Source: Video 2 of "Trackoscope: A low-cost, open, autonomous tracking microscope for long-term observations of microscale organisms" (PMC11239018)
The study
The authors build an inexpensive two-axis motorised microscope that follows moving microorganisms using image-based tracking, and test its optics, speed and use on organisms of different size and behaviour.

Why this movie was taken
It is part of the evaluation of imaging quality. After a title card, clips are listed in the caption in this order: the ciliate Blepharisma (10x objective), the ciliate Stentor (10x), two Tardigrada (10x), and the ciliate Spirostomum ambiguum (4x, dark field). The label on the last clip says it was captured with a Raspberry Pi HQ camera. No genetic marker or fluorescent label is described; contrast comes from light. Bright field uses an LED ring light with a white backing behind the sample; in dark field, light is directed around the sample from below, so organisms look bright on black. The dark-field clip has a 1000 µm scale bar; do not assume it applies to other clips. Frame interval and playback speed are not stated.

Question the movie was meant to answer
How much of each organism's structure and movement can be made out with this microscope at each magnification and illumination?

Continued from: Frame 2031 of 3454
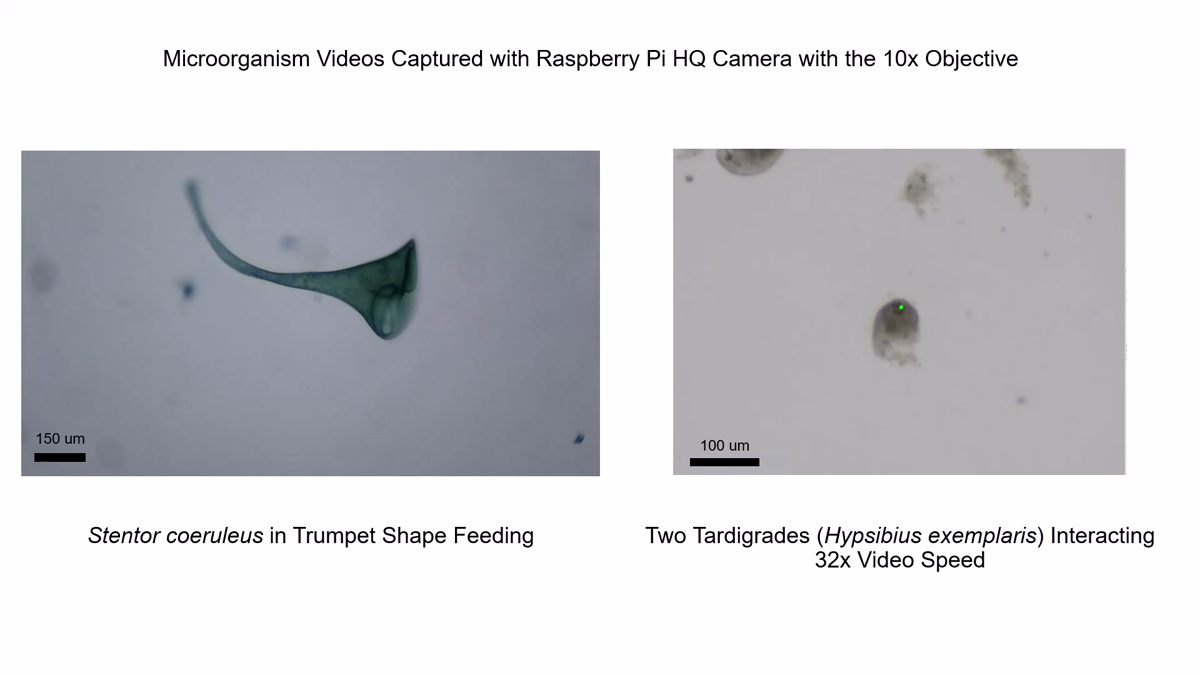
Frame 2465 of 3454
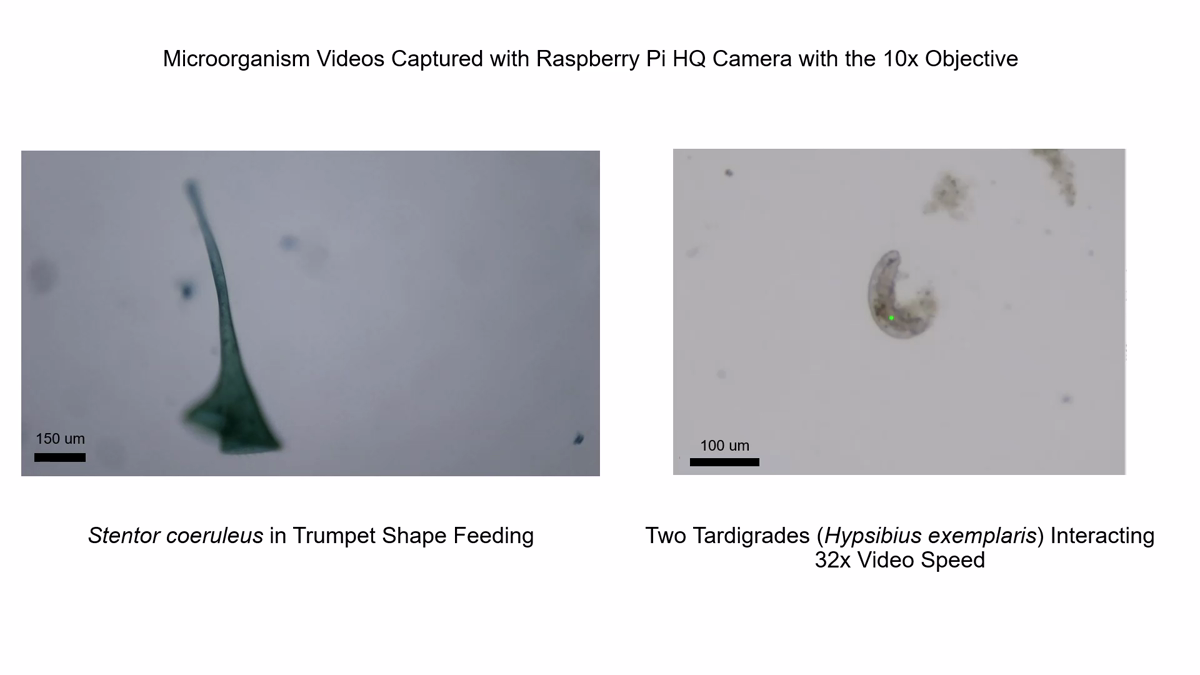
The *Stentor* undoes its stalk bend and re-aims its trumpet again, without contracting. It first swings almost 10° farther, then returns by nearly 60° around the fixed stalk tip at a fairly even pace, and the bell's own axis turns by about 85°. The stalk straightens as the bell turns, so one-sided myoneme tension may be relaxing while cortical microtubules restore the shape; sideways membranelle thrust could also carry the bell. Length stays at about 800 µm. The bell also rolls: its rim becomes a notched outline with one lobe out of focus, probably revealing where the membranelle band spirals into the oral pouch. The pale oval drops from view, which roll could explain, so its identity stays open. Nearby debris still shows no feeding current.

One tardigrade leaves view early, ending the visible pairing. The other repeatedly straightens, balls up and curls around its debris, shifting only tens of micrometres relative to free clumps. Trunk muscles clearly work, but little travel results, consistent with legs that grip, or are tangled in, loose material. Its last curled pose is then held unchanged because the picture itself stops, so this is not rest.

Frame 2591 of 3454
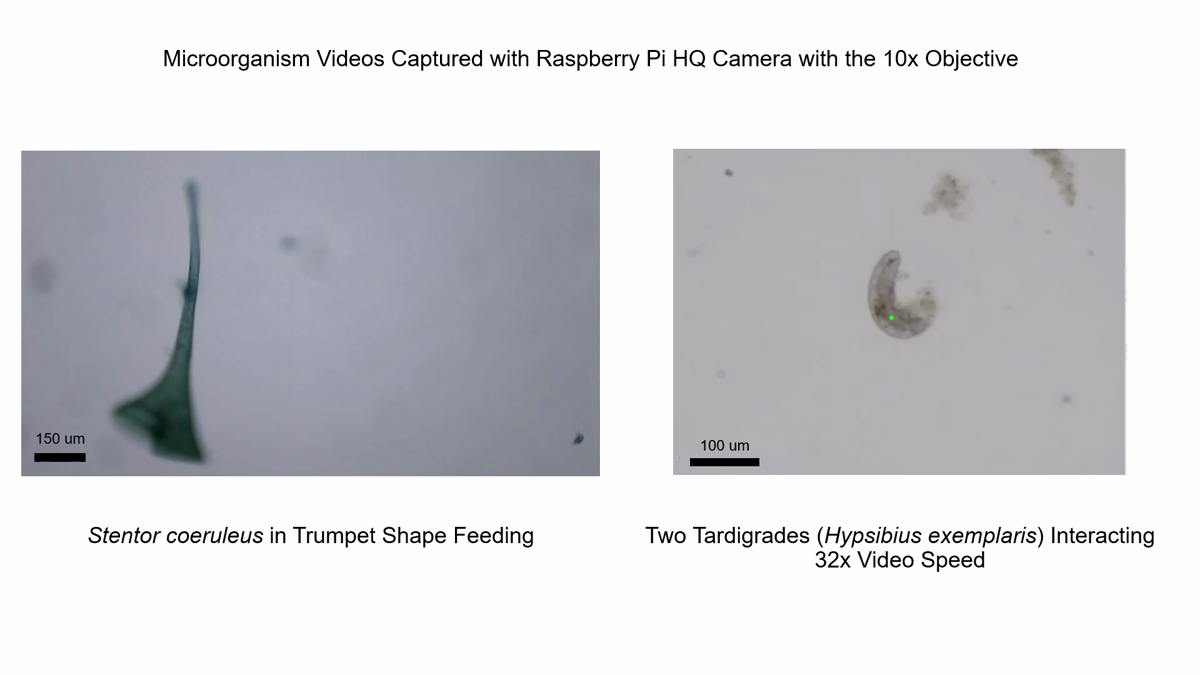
The *Stentor* re-aims its feeding trumpet again by bending and pivoting over its fixed stalk tip, without contracting. The bell starts slowly, swings mostly in an early burst, then settles, shifting the cell's axis by about 15–20° in all. The bell leads: the stalk first bows, then its upper part swings into line and straightens. This order fits thrust from the membranelles pulling a flexible stalk after the bell, but one-sided myoneme tension in the mid-body could produce it too. Length stays near 800 µm and the rim about 300 µm across, so the cortex remains extended. The notched rim persists with only a modest change of aspect.

The stalk passes across a blurred particle without shifting it, so the two probably lie at different depths. The particle's stillness again reveals no feeding current there.

The tardigrade's pose is identical throughout, probably because its clip has ended on a held frame; this is not evidence of rest or dormancy.

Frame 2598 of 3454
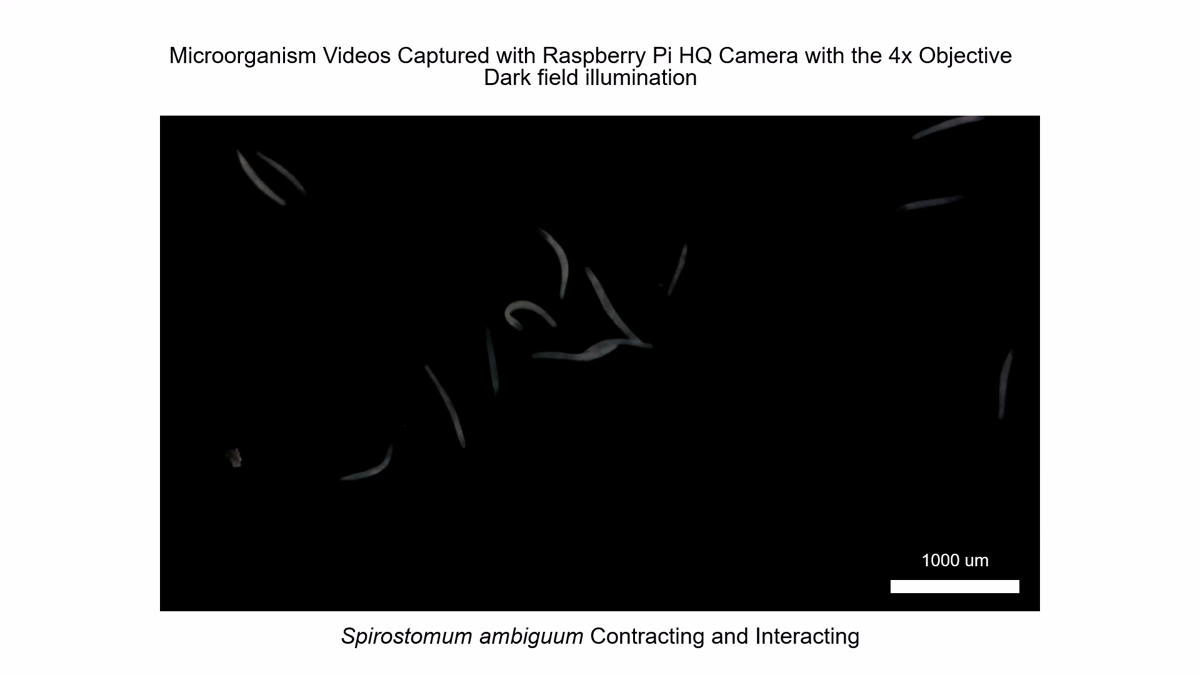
The movie moves to a new system: about a dozen *Spirostomum ambiguum* in dark field, nearly all slender and therefore probably extended, with myonemes relaxed. The longest clearly separate cells measure roughly 700–800 µm, while others project only 400–550 µm; smaller size, tilt in depth or partial shortening could explain this. None has the stubby, thickened shape expected just after contraction. In this species, calcium-triggered shortening is known to more than halve body length within milliseconds.

One cell is bent into a hook yet stays thin, so its body is flexing rather than contracting whole, perhaps through uneven ciliary thrust. Two long cells meet or overlap near their ends, but one view cannot separate contact from crossing at different depths. In dense groups, contraction flow is known to trigger neighbours mechanically and help spread released toxins; whether these cells are close enough remains to be seen.

Scattered light gives posture, but cilia and vacuoles are not clearly resolved. The small irregular body apart from the group is probably debris.

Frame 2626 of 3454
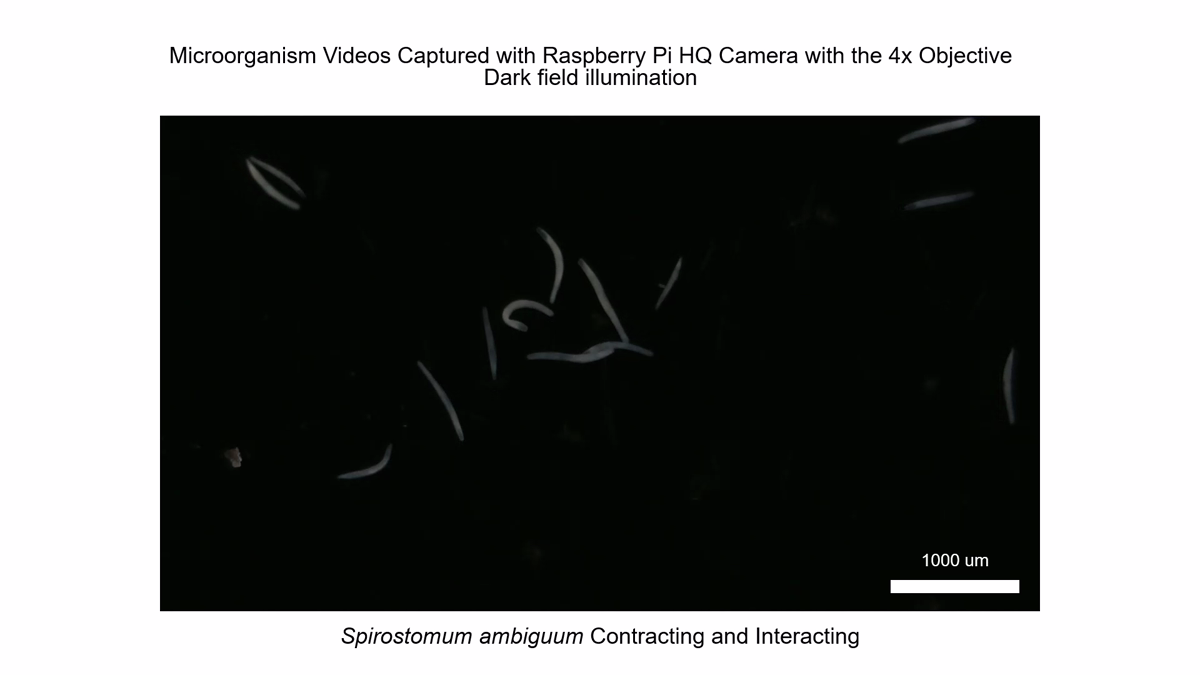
The *Spirostomum* cells swim independently while staying extended. Nearly all the movement comes in the last few frames, after a near-still fade-in, so the brightening and sudden start are not a cellular response. Several cells glide about 60–150 µm along their own long axes. The neighbouring pair near one edge travels in opposite directions, and the irregular body stays put, confirming it as debris and ruling out stage motion or bulk flow. Beating ciliary rows probably drive this, but without a clear front end, forward and backward swimming look alike.

The long cell at the group's centre slides back, so its end now crosses the other's body instead of meeting it near the tip. This shows the two are not firmly joined. The "other" may itself be two overlapping cells, since it spans about 950 µm and thickens midway.

The curved cell's end swings close to the hooked cell, yet neither shortens. Myonemes therefore stay relaxed, and proximity or possible touch triggers no visible contraction.

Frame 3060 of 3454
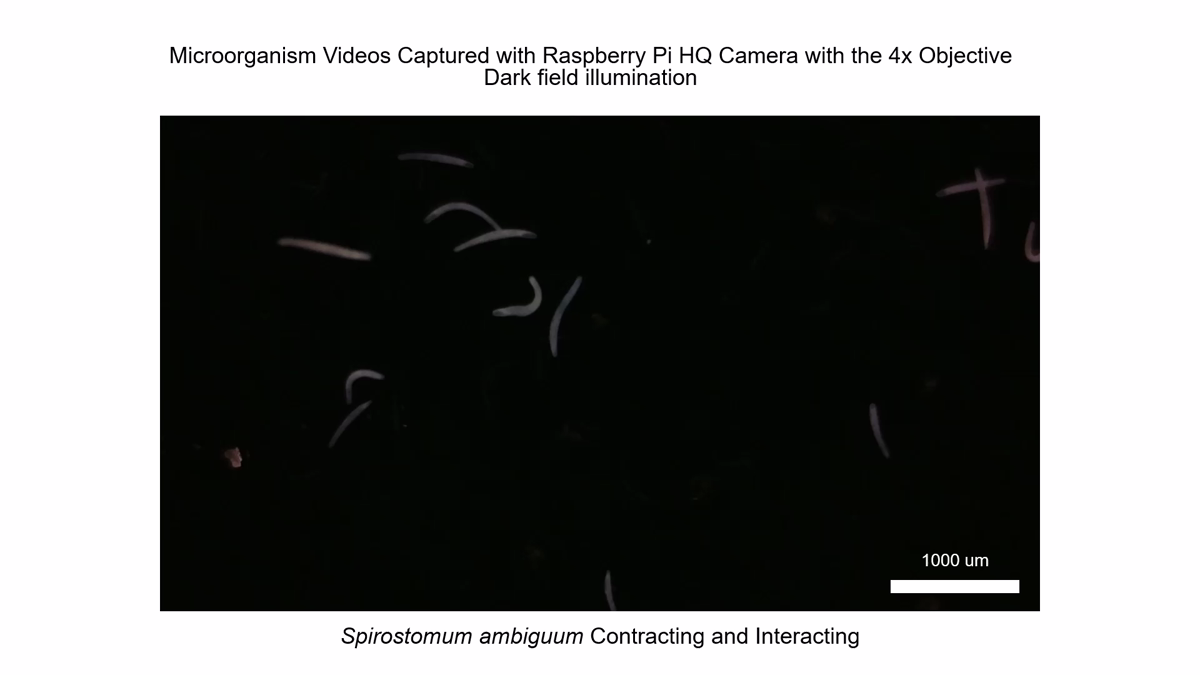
Two *Spirostomum* cells contract together partway through. They cross each other, one hooked around the other, for some time while still long, roughly 600–750 µm each. Between two samples six frames apart, both become short, thick, bright bodies of only about 300–330 µm and lie apart. Shortening by about half with thickening fits calcium-triggered myoneme contraction; tilt would not thicken them. Recovery is far slower: the clearer cell lengthens steadily to about 540 µm over some 85 frames, probably as its cortex re-extends.

Because the pair was touching or overlapping, one contraction may have mechanically triggered the other, or both may have met the same stimulus. A bundle of slender, nearly parallel cells within about 200 µm stays long, so the event does not spread to it. Elsewhere, a lone cell shrinks gradually from about 450 to 200 µm over many frames while curving; that slow change is probably tilt in depth.

The cells then crowd and cross at angles before the cluster loosens into scattered pairs, suggesting passing encounters without lasting attachment. The debris stays fixed, so cilia, not bulk flow, redistribute them.

The unusually long "cell" noted before separates into two, confirming overlap.

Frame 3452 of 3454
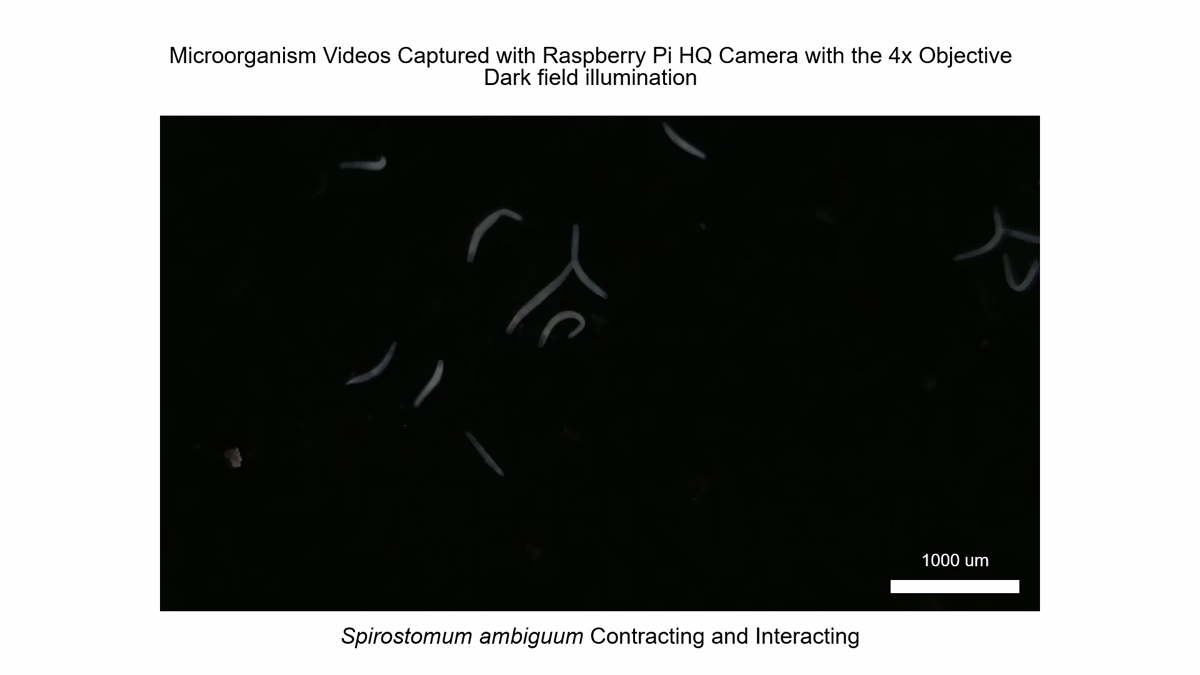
One *Spirostomum* contracts abruptly while lying close beside a neighbour. Between two samples six frames apart, an arched cell about 580 µm long becomes a thick, bright body about 340 µm long, which fits fast myoneme shortening. The neighbour, almost touching it, keeps its length of about 530–580 µm, and others in the group also stay long, so the contraction does not visibly spread. The shortened cell then lengthens only slowly as it crosses that neighbour, consistent with re-extension.

An earlier bright, knotted body is different. That cell shrinks gradually from about 540 to under 300 µm over some 40 frames, folding on itself, and is long again soon after. Such slow shortening with quick recovery suggests a cell coiling or tipping in depth rather than contracting. Isolated cells that shorten gradually near the end can be read the same way.

The cells mostly flex and swim. They hook, line up in parallel, overlap in a bundle and finally meet in a Y, while the debris stays fixed, so ciliary thrust moves them.

Individual contacts are mostly brief, but several cells keep occupying the same millimetre-scale area. Local attraction or repeated turning could hold them there, and chance remains possible.

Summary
These organisms generate movement with cilia, contractile fibres or muscle. The giant *Blepharisma* swims by ciliary beating that individual frames do not resolve. It repeats a cycle of forward swimming, backing and turning (frames 92–526), with most of the turning away from the mouth side during backing. A fourth reversal ends with it swimming out of view (by 631). The cycle resembles a series of avoiding reactions, with no identified trigger.

The *Stentor* keeps its trumpet extended, roughly 800 µm long, while its bell re-aims over a fixed stalk tip (659–2591). Its larger swings turn the bell by about 80° (1597–2465), probably through membranelle thrust, graded myoneme tension or both.

The two tardigrades bend, ball up and straighten as muscles work against body fluid. They touch, part and meet again briefly (659–1093); later one crawls past the other in contact, swapping places (1163–1597). They then separate, and one leaves view (2031–2465).

The *Spirostomum* cells swim, flex, cross and regroup (2598–3452). Two crossing cells contract together (2626–3060), and one contracts alone beside a neighbour that stays long (3060–3452). Shortening is abrupt and re-extension slow. Other short, bright outlines form gradually and are probably tilted or coiled cells.

Playback time is unknown for the ciliates, so these are frame positions, not durations. Still stretches at the start of clips and the end of the tardigrade clip are held pictures, not rest.

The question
The movie answers this partly. At 10x bright field, whole-body structure and behaviour read well: pigment, peristome, dark inclusions and ciliary reversals (as backward swimming) in *Blepharisma* (92–631), the flared bell, oral fold and stalk of *Stentor* (659, 1597, 2591), and the tardigrade trunk, dark gut contents, probable eyespot and legs (659–1597). A fringe near the *Blepharisma* mouth is visible, but ciliary beating, feeding currents and prey capture are not established.

At 4x dark field, *Spirostomum* outline, bending, grouping and whole-cell contraction are clear (2598–3452), but internal structure, cilia and true contact are not. Contraction finishes within six frames, so its course is not resolved, and depth tilt can imitate slow shortening. Different species and no matched clips prevent a direct comparison of magnification or illumination.

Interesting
1. The giant *Blepharisma*, about 370 µm long beside tinted neighbours of up to about 235 µm, carries dark, reddish bodies. They could be vacuoles holding smaller kin, indicating cannibalism. Confidence is low to moderate, since no capture is seen. Feeding it fluorescently labelled *Blepharisma* and following the vacuoles would test this.

2. The *Stentor* bends and straightens without whole-cell contraction, suggesting graded, local control of the cortex or steering by membranelle thrust. The reorientation is certain, its mechanism is not. High-speed imaging with tracer beads and calcium imaging, before and after removing the membranelles, could separate the two.

3. Two crossing *Spirostomum* contract together, while a bundle within about 200 µm stays long; later, one contracts without engaging a neighbour almost touching it. Contact could pass the trigger only when cells are firmly coupled, or both cells may have met one stimulus. The contractions are clear, but the cause has low confidence from two events. High-speed imaging while poking single cells at measured separations would test spread.

